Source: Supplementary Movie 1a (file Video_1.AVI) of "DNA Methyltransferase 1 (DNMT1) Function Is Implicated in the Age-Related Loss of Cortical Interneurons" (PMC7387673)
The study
The authors ask whether the DNA-methylating enzyme DNMT1 plays a part in how inhibitory neurons of the mouse cortex age. In cultured cells they also examine endosome transport and protein degradation, using siRNA against Dnmt1.

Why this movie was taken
It is a control. A cultured cerebellar granule (CB) cell received control siRNA and a plasmid for overexpression of CD63-GFP, which labels endosomal structures (shown in grey, brighter means more signal). The paper measures movement in the neurite-like processes of these cells. Single panel, live imaging at 33°C, 40x with apotome; each frame is a maximum projection of a z-stack through the whole cell. One frame every 5 min, from "Start" to "20 min" (5 frames). Scale bar 10 µm. No label marks which end is toward the cell body.

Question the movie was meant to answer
Do CD63-GFP structures move along the process in a control cell, and if so in which direction and how fast?

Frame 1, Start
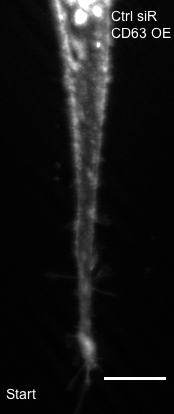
This cultured cerebellar granule (CB) cell extends a tapering, neurite-like process filled with CD63-GFP. CD63 is a tetraspanin that normally concentrates in late endosomes, multivesicular bodies and lysosomes, and it also cycles through the plasma membrane. In axons, kinesins carry such organelles outward along microtubules while dynein returns them toward the soma, where most degradation occurs; in dendrites microtubules point both ways, so either motor could drive either direction (PMC10035078). With control siRNA, this cell should show the baseline for that traffic.

At the start, the largest, brightest CD63 compartments cluster at the wide end, probably the side toward the soma and its late endosome and lysosome pool, although no cell body is in view. Just beyond them sits one small, compact punctum, probably a single endosome or a tight group, and a good candidate to follow. Nearby, CD63 outlines a loop, perhaps tubular endosomes or folded membrane. Farther out, the process carries fainter, uneven signal that is stronger along both edges, as expected if overexpressed CD63 also reaches the plasma membrane. Fine filopodia, one of them splayed into a small fan, project from the distal shaft and from the swollen, growth-cone-like tip, so the membrane there is probably exploratory.

One frame cannot show movement. Motor-driven runs near 1 µm/s could cross this roughly 60 µm process within one 5-min interval, so the series can report net displacement better than true speed.

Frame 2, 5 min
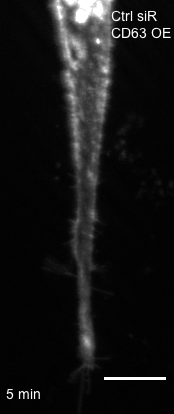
The candidate endosome barely travels, which suggests that it is paused, tethered or caught in back-and-forth motion with little net gain. If this is the same punctum, it has shifted about 0.6 µm toward the wide, probably somatic, end. The CD63-outlined loop beside it keeps its place, although the wide-end tip of its inner arm extends about 0.3 µm the same way. The punctum's net rate of about 0.1 µm/min is far below a sustained dynein run, although brief excursions between frames would be missed. CD63 patches along the nearest edge slip roughly 0.2 to 0.5 µm in the opposite direction, toward the tip, while those on the other edge slip toward the wide end, so the membrane or its cortex is probably shifting or the process is bending slightly. One step is too small to call directed retrograde transport. The large compartments remain clustered at the wide end.

The plasma membrane is livelier. One side filopodium now appears as a striped fan while the fan on the other side has shrunk to a tuft. Because each frame combines slices taken one after another, such a fan may be one filopodium swinging sideways, as filopodia do in other cells (PMC8960877). The swollen tip becomes slimmer and its bright CD63 core draws back about 0.4 µm while the margin bearing the filopodia stays in place, so the growth cone seems to be exploring rather than extending.

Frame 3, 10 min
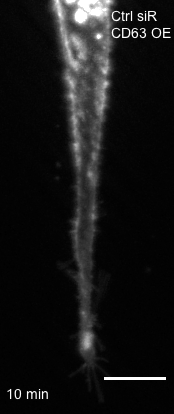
The candidate endosome makes a second step toward the wide, probably somatic, end, so a slow retrograde drift now looks more likely than pure jitter. If it is the same punctum, it has gained about 0.8 µm. The nearest edge's CD63 patches slip 0.1 to 0.3 µm the other way and the mid-shaft stays in place, so a shift of the whole process does not explain it. The two steps total about 1.4 µm in 10 min, roughly 0.14 µm/min. Brief dynein pulls interrupted by pauses or tethering would fit, as would slow cytoplasmic drift. Drift gains some support from the loop: its end nearer the tip holds still, but its inner arm lengthens another 0.5 µm toward the wide end as its dark interior begins to fill in. The large compartment on the punctum's side changes outline, probably a small rearrangement or a focus difference within the late endosome and lysosome pool, while its rounded neighbour keeps its form.

At the distal end, filopodia turn over within minutes: the earlier side fan shortens, another appears on the opposite side, and the tip replaces its long filament with a spray of shorter ones. The swelling's CD63 core hardly shifts and the growth cone still does not advance, so this protrusion remains exploratory.

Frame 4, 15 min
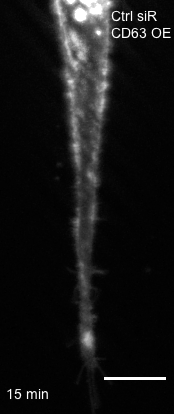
The candidate endosome takes a third small step toward the wide, probably somatic, end, which strengthens the case for slow net retrograde drift. Assuming it is the same punctum, it gains about 0.6 µm, or roughly 2.0 µm over 15 min, near 0.13 µm/min. CD63 patches along the edges near it shift only about 0.2 µm, in opposite directions on the two sides, and the nearest edge again moves against the punctum, so neither the whole process nor that edge is carrying it. Brief dynein pulls against tethering remain plausible.

The CD63-outlined loop keeps its tipward end in place, but its inner arm lengthens by about 0.8 µm toward the wide end, some 1.6 µm since Start, nearly keeping pace with the punctum. Its dark interior remains as narrow as before. The membrane may be stretching or sliding in a slow flow of the inner cytoplasm that also carries the endosome, or both may be pulled by motors.

Distally, the side fans have given way to thin filopodia, with two curled ones beside the shaft, and the tip's spray to a long, faint protrusion with a few short ones. The bright CD63 swelling shortens and its centre draws back about 0.3 µm while the filopodia keep their rooting point, so the growth cone's fine processes reach outward without its body advancing.

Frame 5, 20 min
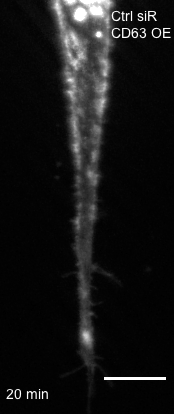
The candidate endosome reverses, which weakens my case for steady retrograde drift. If it is the same punctum, it moves about 0.3 µm back toward the tip, leaving a net gain of about 1.6 µm toward the wide, probably somatic, end over 20 min. CD63 patches along the nearest edge also creep tipward, by only about 0.1 to 0.2 µm, while those on the opposite edge creep the other way. They did the same in earlier intervals, when the punctum moved against the nearest edge, so this creep alone does not explain the reversal. A brief kinesin pull, recoil against a tether or a change in cytoplasmic flow is possible. The large compartments nearly hold their places.

The CD63-outlined loop's inner arm stops lengthening and draws back about 0.1 µm, again following the punctum's direction. Its dark interior has become smaller and shallower, so the structure persists while its membrane remodels, folds or tilts.

Distally, a side filopodium lengthens from about 3 to nearly 6 µm and others splay from the tip. The bright swelling draws back another 0.4 to 0.5 µm while the filopodia keep their rooting point, so CD63-bearing material is moving within the tip rather than the whole tip retracting. Over 20 min, this control process shows active protrusion but no resolved long-range endosome run; shorter intervals would be needed to catch one.

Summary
Motor proteins, membrane tethers and actin probably together determine where CD63 compartments and CD63-bearing membrane go in a neurite-like process, though none of them is labelled here. In axons, kinesin and dynein move late endosomes along microtubules, and maturing endosomes return to the soma for degradation (PMC10035078). In this control cell, the large compartments, probably late endosomes and lysosomes, stayed clustered at the wide end from Start to 20 min. One nearby punctum, if it is the same throughout, stepped toward that end by about 0.6 to 0.8 µm per interval until 15 min, then slipped back about 0.3 µm. The CD63-outlined loop persisted with its tipward end in place, but its inner arm lengthened about 1.6 µm toward the wide end by 15 min and its dark interior gradually filled in. The plasma membrane was more active. Filopodia and fan-like protrusions, some perhaps single filopodia swinging sideways, were replaced between frames, probably through actin turnover. The bright distal swelling became compact and drew back about 1.2 µm, while the margin where the tip filopodia root stayed nearly in place.

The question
The movie answers this partly. One CD63 punctum shows slow net movement toward the wide, probably somatic, end: about 2.0 µm from Start to 15 min, near 0.13 µm/min. At 20 min it reverses by about 0.3 µm, leaving roughly 1.6 µm net. Spots outside the process and a mid-shaft CD63 patch show no matching displacement, so the field and the whole process did not slide. The edge nearest the punctum crept about 0.6 to 1 µm the other way, so that edge did not carry it. However, the loop's inner arm moved with nearly the same timing, so local flow of the inner cytoplasm may contribute alongside motors. No long-range run is resolved, and 5-min intervals cannot give true speed or exclude fast movement between frames. For comparison, two puncta in a knockdown process of the same study, if correctly matched between frames, shift about 5 to 6 µm in 20 min; two cells cannot establish a difference. Retrograde direction is tentative without a visible soma.

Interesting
Small CD63-positive spots sit beside the shaft, outside the process, and hold their places within about 0.1 µm in all five frames. They could be exosomes or membrane left on the substrate, since CD63 marks exosomes in many cells. Confidence is low: debris or autofluorescence could look the same. Untransfected controls, a pH-sensitive CD63 reporter and blocking secretion would test this.

The distal CD63 swelling is elongated at Start and compact by 15 to 20 min, while filopodia keep forming around it. Its total signal does not rise, so it is condensing or shifting backward rather than clearly gaining endosomes. Organelles may be moving back within the tip, or the tip cytoplasm may be contracting behind a fixed margin. Confidence in the change is fairly high, in its cause low. A plasma membrane marker, a volume marker and fast imaging would separate these.

The two edges of the proximal process creep in opposite directions throughout, tipward on the punctum's side and toward the wide end on the other. Slight bending, twisting or opposed cortical flows would fit. Confidence in the motion is moderate, in its cause low; an actin label with faster 3D imaging would test it.

A CD63 patch midway along the shaft persists for 20 min. It may be a docked endosome or a stable membrane domain. Confidence in its persistence is fairly high, in its identity low. Photobleaching recovery, LysoTracker and a microtubule label would distinguish them.

